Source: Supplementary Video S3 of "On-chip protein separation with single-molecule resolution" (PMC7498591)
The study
The authors scale SDS-PAGE down to a silicon chip with a glass-sealed channel about 0.65 µm deep and 50 µm wide, filled with UV-cured polyacrylamide gel, and image fluorescently labelled proteins by widefield microscopy while a voltage is applied.

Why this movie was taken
It belongs to the tests with a single purified protein. There are no cells. The sample is denatured carbonic anhydrase in SDS, covalently labelled (lysines, NHS ester) with the red dye Atto647N; labelled protein appears bright on a grey background. The applied bias is 30 V, with the ground electrode on the left and the positive electrode on the right. The fixed view is 1.3 mm into a 1.5 mm gel. Single panel, 641 nm excitation, 60× oil objective, EM-CCD camera, 19.31 frames per second, about 267 nm per pixel, field about 136 × 136 µm. No clock or scale bar is visible in the frames supplied; the time of the first frame after voltage onset is not stated.

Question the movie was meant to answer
Can individual labelled proteins be told apart at this position in the gel, how do they move, and how does their number in view vary over time?

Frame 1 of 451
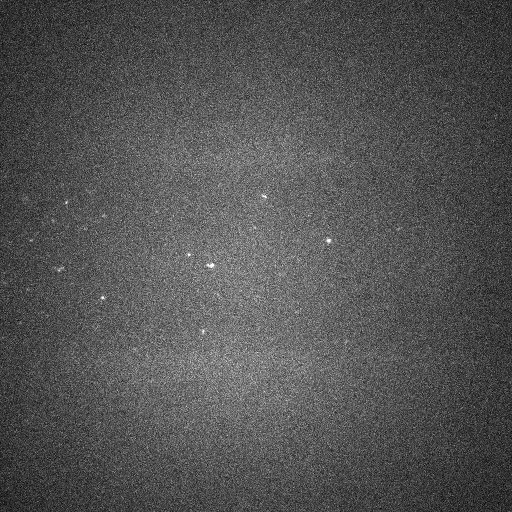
The system is carbonic anhydrase, a protein of about 29 kDa, unfolded by SDS and driven through a polyacrylamide mesh. In SDS-PAGE generally, bound detergent gives each chain a negative charge roughly proportional to its length, so the field pulls it toward the positive electrode while the gel fibres slow it according to size. If most of the 30 V drops across the 1.5 mm gel, the field is about 200 V/cm. The 0.65 µm depth should keep every molecule near focus, and the Atto647N on its lysines makes it visible. The movie tests whether single chains can be followed here, 1.3 mm along, and how their number changes as the protein band migrates.

At this moment the gel holds few detectable proteins. About half a dozen bright, well-separated spots lie within a strip about 40 µm wide, fitting the 50 µm channel, and a cluster of fainter ones sits on the ground-electrode side, upstream. This is probably sparse protein at the edge of a band, perhaps its leading edge, but one frame cannot show arrival or movement. The brightest, including a paired spot, could be multiply labelled chains, close neighbours, aggregates or molecules stuck in the gel; persistence in place will help separate these.

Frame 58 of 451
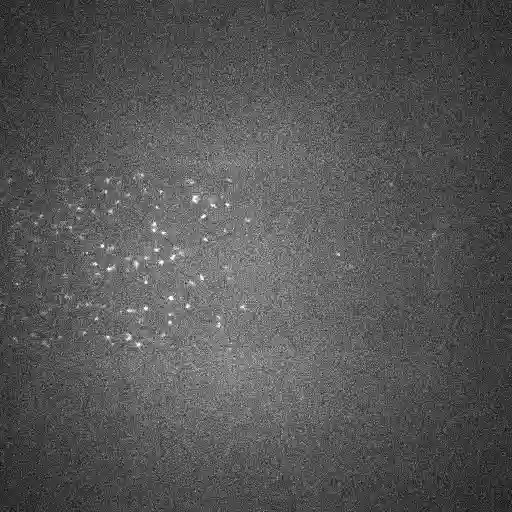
The main carbonic anhydrase band is now arriving: over about 3 s, detectable proteins rise from a few dozen at most to about 100. They advance from the ground side toward the positive electrode, as expected for SDS-coated, negatively charged chains, and the dense front now reaches about mid-field. They fill a strip about 50 µm wide, so protein spans the whole channel yet is still mostly resolvable as separate spots.

The sparse spots seen at the start move too, including the bright ones and the pair, so they were forerunners rather than molecules stuck in the gel. Chains near the entry side drift at about 13 µm/s, a mobility near 6.5 × 10⁻⁶ cm²/V·s at the assumed 200 V/cm. Traceable forerunners slow as they cross the view, the pair from about 14 to 12 µm/s and the one furthest ahead from about 11 to 9 µm/s. Diffusion scatters such short tracks, but a shared slowing along the channel would mean denser gel or a weaker local field downstream. Weaker illumination near the entry side probably hides some molecules, so the count there is a minimum.

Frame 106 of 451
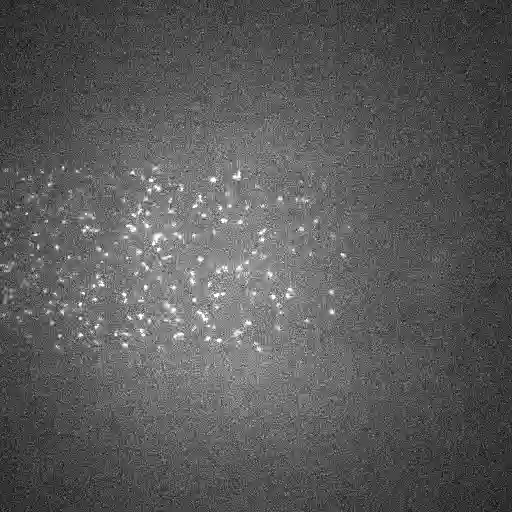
The main carbonic anhydrase band keeps filling the view, and its leading edge is sparse and graded. Detectable proteins rise from about 100 to roughly 220 in about 2.5 s, and the front advances some 25 µm, to about two-thirds of the way across. That is near 10 µm/s, yet chains on the entry side drift at about 13 µm/s, those in the middle at about 11 and the few further on at 8-9. The chains therefore meet more resistance, or less field, as they move down this stretch of gel. Most chains lie well behind the front, thinning toward the positive electrode over tens of micrometres. Diffusion, varied paths through the mesh and the initial injection width probably all contribute, though weaker illumination at either side also lowers the visible count.

Proteins keep entering from the ground side, so no trailing edge has appeared. Most remain separate, at an average spacing of roughly 4-5 µm, but some close neighbours now merge into larger bright patches, so simple spot counts will begin to underestimate. No molecule stays put, which argues against much sticking. The few forerunners ahead have exited or become too faint to detect.

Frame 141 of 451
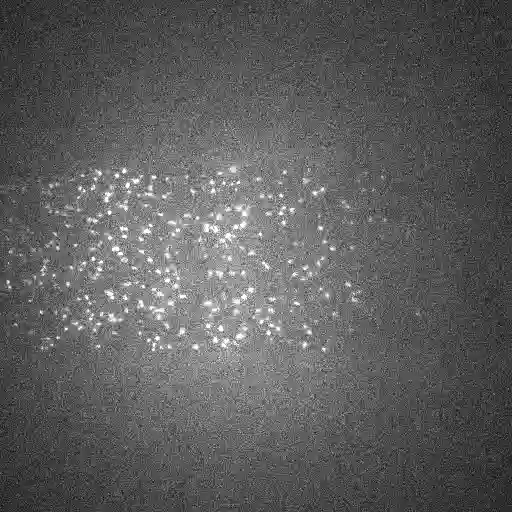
The carbonic anhydrase band is still building up as fast as before: visible proteins rise from roughly 220 to about 300 over about 1.8 s, so arrivals still clearly exceed losses. A loose cluster in the middle of the channel and the sparser gap behind it both travel about 20 µm toward the positive electrode, or roughly 11 µm/s. They keep their coarse form while neighbouring molecules shift, as expected if the chains share a drift and diffusion or slightly different paths through the mesh jostle them locally.

That drift again depends on position: about 12 µm/s near the entry side, 10-11 in the middle and nearer 9 toward the exit. The leading edge seems to advance less than the middle of the band, partly because chains there really are slower and partly because they become undetectable in weaker light, perhaps with some bleaching. The outermost entry strip looks somewhat thinner, but just inside it the chains are as dense as at any time so far, so supply is not clearly falling. Still, nothing clearly stays put, and close pairs continue to merge, keeping the count a minimum.

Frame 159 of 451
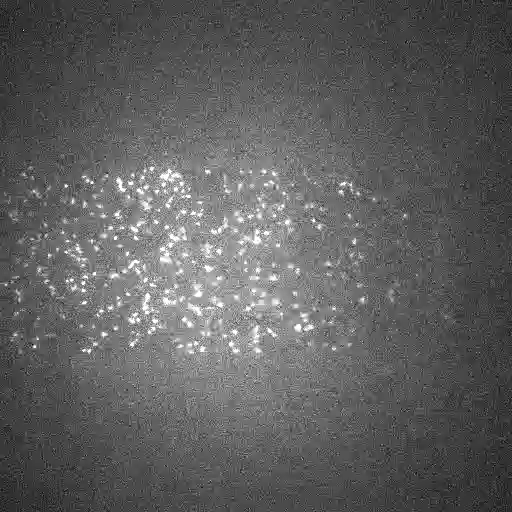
The carbonic anhydrase band keeps migrating, and proteins are still entering from the ground side. Over about 0.9 s, recognisable groups, one near the upper channel wall and another near the lower wall, shift roughly 10 µm toward the positive electrode, or 10-11 µm/s. This is the pace of the middle of the view; chains near the entry side still move at about 12 µm/s and those toward the exit at about 9. Each group loosens or tightens as it travels, probably because diffusion and random encounters with gel fibres add to the shared drift.

The visible number rises more slowly now, to about 330, as more chains reach weak light or leave on the exit side. Molecules still dot the dim entry region densely, so there is no trailing edge. Forerunners ahead of the band also advance as they fade, consistent with loss of detection rather than stalling. More neighbours overlap in the dense middle, probably by chance: the groups keep rearranging, which argues against stable aggregates. Nothing clearly sticks.

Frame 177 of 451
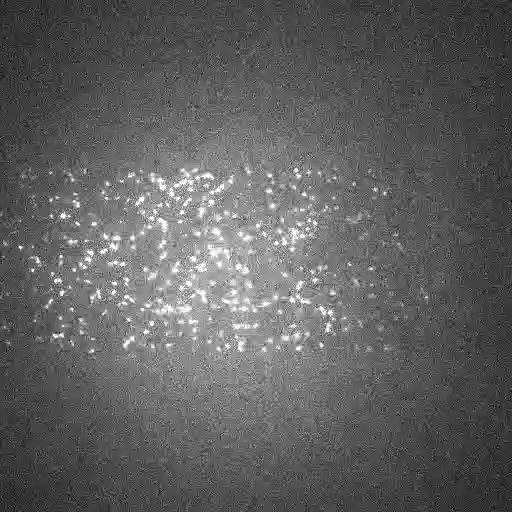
The carbonic anhydrase band now seems close to a plateau in this view: over about 0.9 s the chains keep drifting toward the positive electrode, while the visible number creeps up only to about 350, so detectable arrivals roughly balance losses at the exit side. A loose mid-channel group and the crowd near the upper wall each move about 9-11 µm, near 10 µm/s, as other chains in the middle do; chains at the entry side remain faster, near 12 µm/s, and those toward the exit slower, near 9. Both groups change shape on the way, with neighbours parting and merging, which continues to favour chance encounters over stable aggregates.

More faint molecules now lie well ahead of the dense region, as expected when the band's graded front moves into weaker light. The outermost entry strip holds about a third fewer chains than before, which might be a local gap or the first hint of lower supply; molecules just behind the dense middle remain plentiful, so this isn't yet a trailing edge. Horizontal streaks near the lower wall are probably compression of crowded spots, not stretched proteins.

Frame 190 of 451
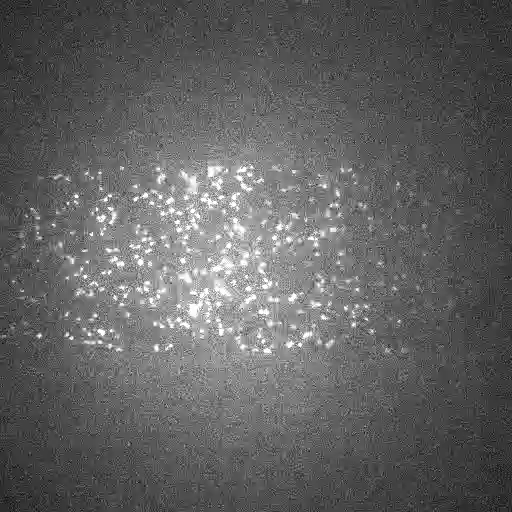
The carbonic anhydrase band stays at its plateau: over about 0.7 s chains move steadily toward the positive electrode, while the detectable number remains around 350. The crowd at the upper wall, a small group downstream near the lower wall and another at the entry side each shift about 7 µm, or 10-11 µm/s. Chains near the walls and in the middle of the channel drift alike, so field and gel resistance seem fairly uniform across its width. They are less uniform along its length, where entry-side chains still lead at about 12 µm/s and exit-side ones move at about 9.

Faint proteins still appear in the outermost entry strip, but it has not refilled since it thinned, so supply is continuing at a lower rate than at its height. This could be a broad local gap or the start of the band's rear. Several neighbours in the dense middle merge into broad patches whose outlines keep changing, which fits crowded chains overlapping, plus compression blur, better than aggregation. The earlier streaks at the lower wall have gone, supporting their reading as compression. Nothing clearly sticks.

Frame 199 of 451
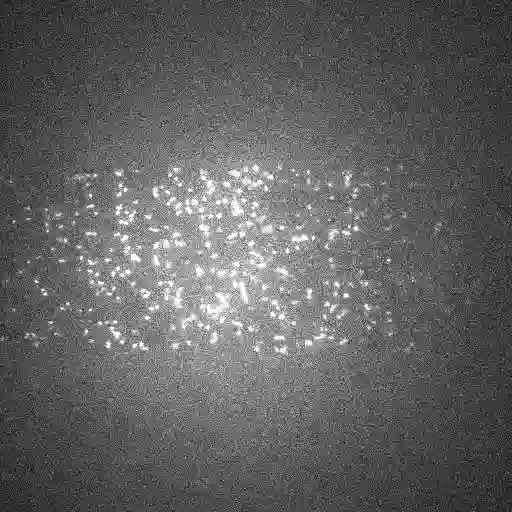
The carbonic anhydrase band remains at its plateau: over about 0.5 s the chains drift together toward the positive electrode, with roughly 350 still detectable. A tight group on the entry side and several small groups along the lower wall each move about 5 µm, close to the 10 µm/s of the mid-view chains around them.

The crowd near the lower middle travels with this drift and survives the whole interval. Its outline keeps changing and it partly resolves into separate spots, which still favours a local concentration of chains over one aggregate. Sideways wandering of single chains amounts to only about 1 µm in half a second, too little to scatter a group several micrometres wide but enough to reshuffle neighbours.

Proteins still enter from the ground side, but more sparsely: the strip just inside the entry edge is thinner than during the build-up. Supply is probably past its peak, though the rear of the band is not yet a clear edge.

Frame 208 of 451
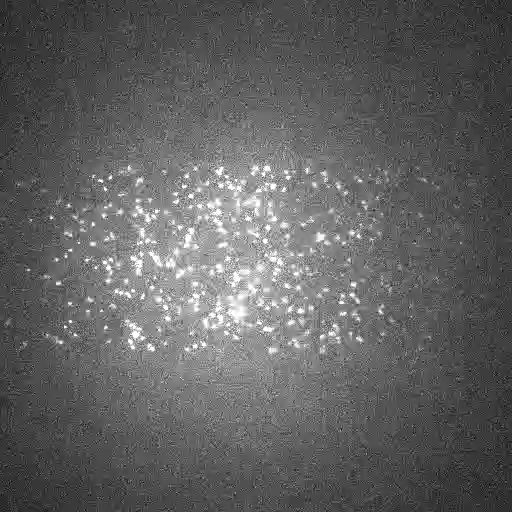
The carbonic anhydrase band is still at its plateau. Over about 0.5 s, a crowd near the lower middle of the channel, a small cluster behind it along the lower wall and a group at the upper wall each move roughly 5 µm toward the positive electrode. Mid-view chains therefore keep a pace near 10 µm/s, and the detectable number remains around 350.

The lower-middle crowd has now held together for about a second. It first stretches out, then gathers into a brighter core about 4-5 µm wide with separate spots at its edge. It keeps pace with single chains nearby, which is useful evidence: a true aggregate would probably be sieved more strongly and fall behind. I still favour overlapping chains, though a small bound cluster in the unresolved core can't be excluded.

Proteins on the entry side are clearly thinning, to little more than half their density during the build-up, and chains carried downstream are not being replaced at the same rate. Some still arrive from the ground side, so this is probably the gradual start of the band's rear; the total holds because most of the band is still in view.

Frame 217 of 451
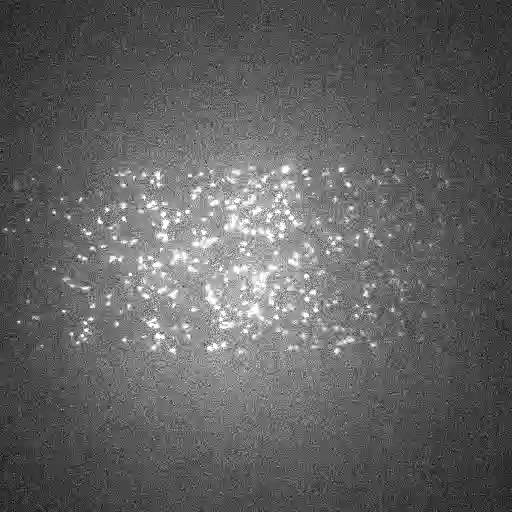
The carbonic anhydrase band remains at its plateau, with about 350 detectable chains, but its most crowded patch is now loosening. Over about 0.5 s the lower-middle crowd moves roughly 5 µm toward the positive electrode while its bright core breaks into smaller bright patches and separate spots around it. Splitting like this strengthens the case for many chains passing close together; the remaining core could still hide a small bound cluster.

Groups along the lower wall on the entry side cover 5-6 µm and keep their rough arrangement, so their drift is about 11-12 µm/s. Matches near the lower wall toward the exit cover only about 4 µm. That difference belongs to the whole population: exit-side chains average about 8.6 µm/s against almost 12 at the entry. The gel is probably tighter or the local field weaker further along; the movie reports neither directly.

New proteins still enter from the ground side, but the entry region stays thin, so the sparse rear of the band is advancing into view.

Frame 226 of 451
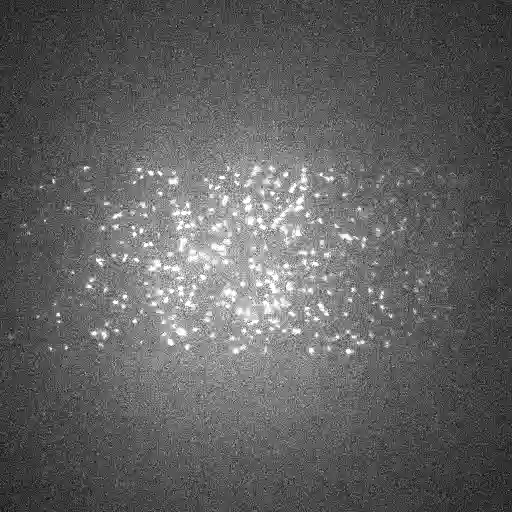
The carbonic anhydrase band is at the end of its plateau: about 340-350 chains remain detectable as the field carries them toward the positive electrode. Over about 0.5 s, groups along both walls on the entry side move roughly 4-6 µm, or 9-12 µm/s, around a local average near 11. The lower-middle crowd keeps loosening into separate spots as it travels, which further favours many chains in passing overlap over one aggregate. Behind it, a lower-wall group tightens into a merged patch and then partly separates again, the same reshuffling.

Near the lower wall toward the exit, a bright spot covers only 3-4 µm, about 7-8 µm/s. Chains on that side average about 8.4 µm/s, so it moves much like its neighbours and needs no special explanation such as an aggregate. The slower pace there points to the place rather than the molecule: locally tighter gel or a weaker field.

The entry strip is sparse and thinning further, with arrivals well below their earlier rate, so the band's gradual rear is now inside the view.

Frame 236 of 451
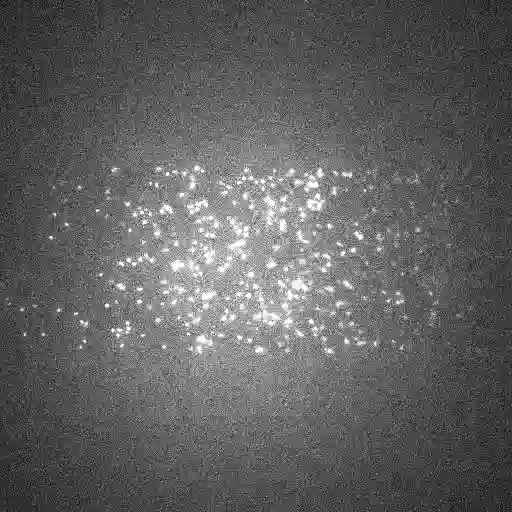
The carbonic anhydrase band is beginning to leave more chains at the exit than it gains at the entry: detectable proteins slip from about 340 to about 325, and supply from the ground side keeps falling. Over about 0.5 s, groups near the upper and lower walls on the entry side and a crowded patch at mid-channel each move roughly 5-6 µm toward the positive electrode, or 10-12 µm/s. Averaged over many chains, the drift is about 11 µm/s at the entry side, just under 10 in the middle and about 8 toward the exit. Single chains scatter more widely than groups do, as expected from diffusion and encounters with gel fibres on top of the shared drift.

Crowding keeps turning over: the mid-channel patch opens into smaller patches and spots, while a lower-wall group closes into a compact bright patch, again favouring passing overlap over aggregation. A few new molecules enter in the lower half of the channel, while almost none enter in the upper half. The thinning has lasted over a second and is moving downstream with the chains, so it is more probably the band's rear than a local gap.

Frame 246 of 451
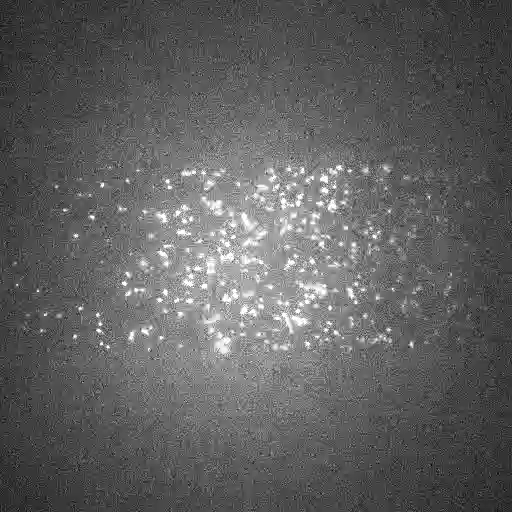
The carbonic anhydrase band is now thinning clearly from behind. Over about 0.5 s the rear of the dense region moves roughly 4-6 µm toward the positive electrode, about as far as the chains, and arrivals from the ground side do not fill the space behind it. This thinning is travelling into better light, where proteins should be easier to see, so weak illumination cannot explain it. It continues a steady fall in supply, so this is most probably the band's tail. A few new molecules do enter, almost all in the lower half, and the detectable number eases to about 320.

Groups along both walls move about 5 µm, roughly 10 µm/s. The population still slows along the channel, from about 11 µm/s at the entry side to 8 toward the exit. The compact lower-wall patch moves with its surroundings and reshapes without dispersing, favouring overlapping chains, though a small bound cluster remains possible.

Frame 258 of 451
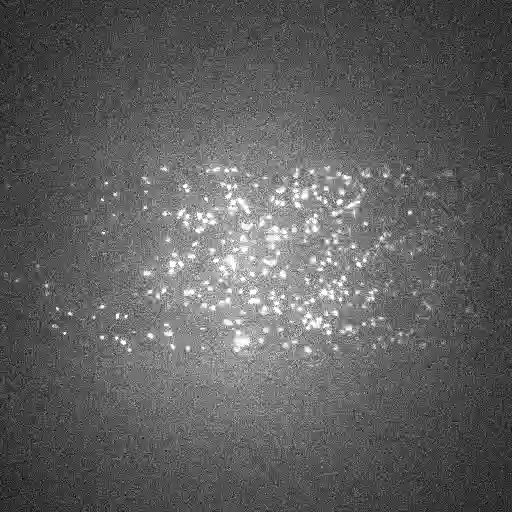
The carbonic anhydrase band is passing into its tail. Over about 0.6 s the rear of the dense region moves 5-6 µm toward the positive electrode, and the space behind it stays sparse. Only a few new chains arrive from the ground side, mainly in the lower half, while almost none follow along the upper side, so supply is failing unevenly across the channel. The detectable number continues to fall, to roughly 310.

Groups at the entry side and mid-channel also cover about 5-6 µm, or 8-10 µm/s. This is a real, gradual slowing: mid-view chains now average about 9 µm/s, against about 11 when the band was first filling the view, and exit-side chains about 8. A falling field, rising drag from the gel, or later chains of lower mobility could each contribute. The compact lower-wall patch keeps this local pace and has stayed bright for about a second while its outline changes. Crowding still fits, but its persistence leaves a small bound cluster possible. By contrast, the lower crowd downstream briefly merges and then opens into separate spots, as passing chains should.

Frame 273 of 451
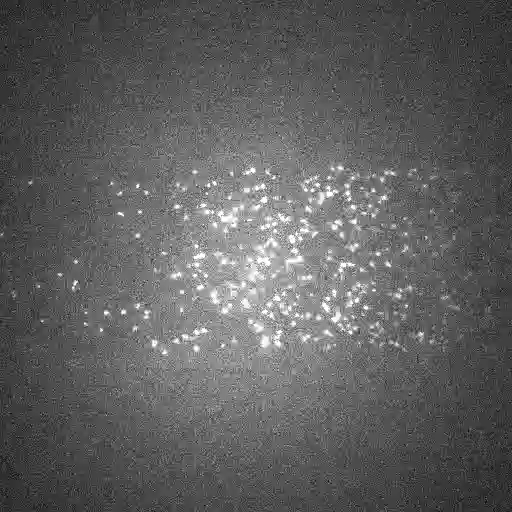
The carbonic anhydrase band is passing through its tail. Over about 0.8 s the rear of the dense region moves 7-8 µm toward the positive electrode, and the space behind it does not refill. A few isolated chains still trickle in, now including one or two in the upper half, so the tail is a sparse scatter rather than a sharp end. Since about 290 chains remain visible, the thinning has mainly affected the entry side.

Groups at mid-channel and near the upper wall cover 7-8 µm, and likely single-chain matches in the sparse tail 8-9 µm. The faster pace of the tail chains reflects where they are: near the entry side the average is almost 11 µm/s, in the middle about 9 and toward the exit about 8. The compact lower-wall patch advances about 6 µm, near 8 µm/s, only slightly below the chains around it and within the scatter of their wandering, so it is not clearly held back. Its bright core has persisted for almost two seconds, which leaves a small bound cluster possible, but without a distinct lag crowding remains the simpler reading.

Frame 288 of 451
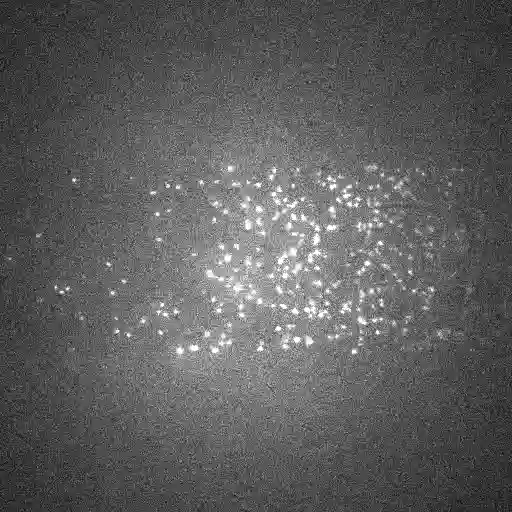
The carbonic anhydrase band is draining through its tail. Over about 0.8 s its rear moves roughly 7-8 µm toward the positive electrode and the space behind it doesn't refill. The count slips to about 275, and the dense middle resolves more cleanly into single chains.

Chains trailing on the entry side aren't slow as a group: most likely matches cover 8-10 µm, near the 11 µm/s average of that region, and one isolated chain near the upper wall covers almost 12 µm, about 15 µm/s. The upper-wall group downstream moves about 7 µm, in step with its slower neighbourhood. The tail may therefore owe more to late release from the injection zone than to low mobility of its chains. A bright close pair near the lower wall lags, at perhaps 5-9 µm/s, and merges and separates on the way; random wandering shifts a chain's apparent speed by about 2 µm/s over such a short time, so this needs no difference between molecules.

The compact lower-wall patch now opens into several spots while moving about 7 µm. That makes a bound cluster less likely and favours crowded chains.

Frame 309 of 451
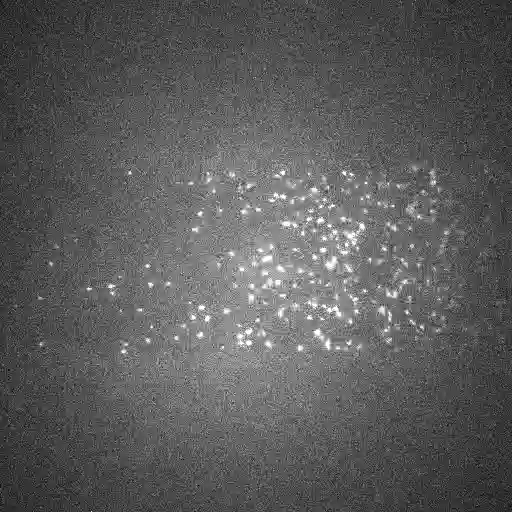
The carbonic anhydrase band is still draining, with its tail supplied only by isolated chains. Over about 1.1 s the rear of the dense region moves roughly 9-11 µm toward the positive electrode. A few newcomers follow from the ground side, mainly in the lower half, too few to replace the departing chains. Around 245 proteins remain detectable, concentrated on the exit side, where weak light hides some.

Chains near the entry side drift at almost 11 µm/s, mid-view chains at about 9 and the exit-side majority at under 8, so the overall average is now well below its early value. A lower-wall group shifts about 11 µm while closing from a line into a loose ring of separate spots, so the pair that lagged there shows no clear lag now. The isolated trailing chain near the upper wall remains traceable and covers about 15 µm, near 14 µm/s. It is faster than its neighbours by more than wandering usually gives, but it is one chain among hundreds; lower SDS-protein drag or an easier gel path are possible. The former compact patch briefly merges with neighbours into a bent streak, then partly resolves, again fitting crowding.

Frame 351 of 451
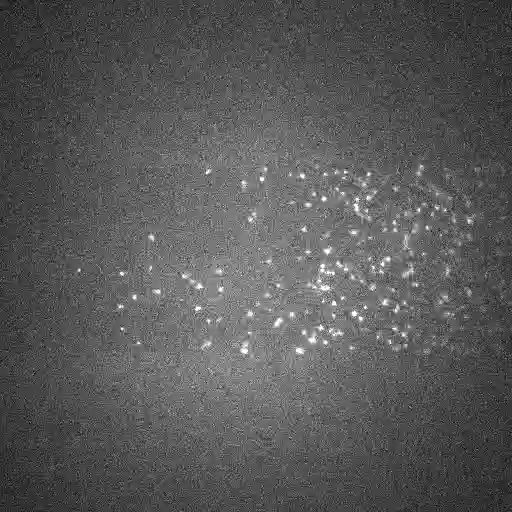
The carbonic anhydrase band is mostly leaving the view: over about 2.2 s detectable proteins fall from about 245 to about 190. Sparse chains still enter from the ground side, chiefly in the lower half, too few to replace those carried toward the positive electrode. The remaining crowd is concentrated on the exit side, where weak light lowers the count.

The chains are moving more slowly than when the band arrived. Those in mid-view now average about 8 µm/s and those on the exit side about 7.4. Chains followed for several seconds usually lose speed on the way, so this is not only a change in which molecules are present. The isolated trailing chain near the upper wall covers about 21 µm, or 9.6 µm/s, down from about 14. Two newer tail chains move near 9 µm/s because they are still in the faster entry region. A pair in the upper half, behind the dense region, covers about 14 µm, near 6.5 µm/s, a little below its neighbourhood. Sideways wandering of the chains has weakened too, from about 1.7 to 1.0 µm²/s as a diffusion coefficient, which favours rising drag in the mesh over a weaker field alone. Nothing clearly sticks.

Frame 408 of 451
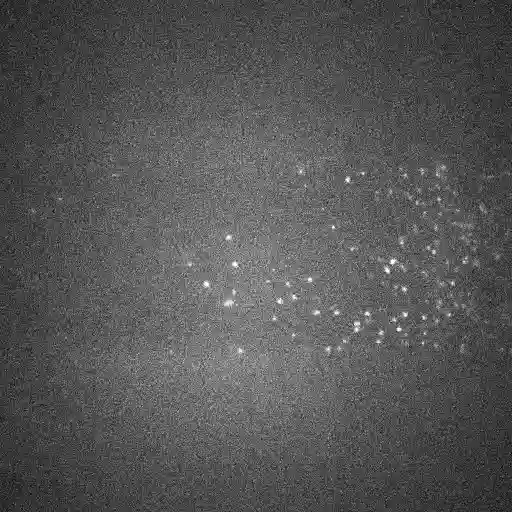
The carbonic anhydrase band has now largely left the view: over about 3 s detectable proteins fall from about 190 to about 120, and most of these sit in weak light on the exit side. Supply from the ground side is nearly spent, with only a few faint newcomers, mostly in the upper half. The decline in the view has been slower than the rise, helped by the chains' falling speed, which keeps them in view longer.

Sparse tail chains are easy to tell apart. The rearmost bright chain covers about 30 µm, near 10 µm/s, while one ahead covers only about 20 µm, near 7 µm/s, and their gap along the channel halves from about 19 to 10 µm. Chains catch up like this partly because everything slows along the channel: the average is now about 9.5 µm/s at the entry side, 8 in the middle and under 7 toward the exit. Random wandering accounts for much of the rest, so the two need not differ in mobility. The lagging upper-half pair, near 7 µm/s, now fits its surroundings. Denser gel, a weaker local field or a general fall in drive could all slow the chains. A lower-half cluster merges and reopens into spots, again favouring overlap, and nothing clearly sticks.

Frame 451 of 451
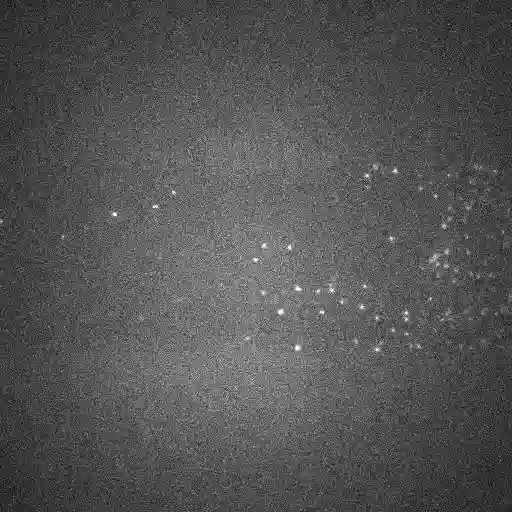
The carbonic anhydrase band is in its last sparse tail, and the movie ends before the view empties. Over about 2.2 s detectable proteins fall from about 120 to about 90, mostly in weak light toward the exit. Two more chains appear at the entry edge, so supply isn't quite exhausted.

The chains that remain are slow because of where and when they are moving. Three newcomers in the upper half cover about 22, 25 and 15 µm (9.7, 11 and 7 µm/s), and the gap between the two leading ones closes from roughly 15 to 5 µm. A bright chain near the lower wall, further along, advances at 7 µm/s, and the exit-side majority averages only about 6. Fast and slow chains are thus sorted mainly by position, with wandering adding scatter. At every position the pace is also lower than when the band arrived, so the driving field has weakened, drag has risen, or later chains are less mobile.

One crowded patch toward the exit advances at about 5 µm/s for over a second, brightens, then opens into spots. Its neighbours move little faster, so it isn't distinctly held back, and passing overlap is the simplest reading. Nothing clearly sticks.

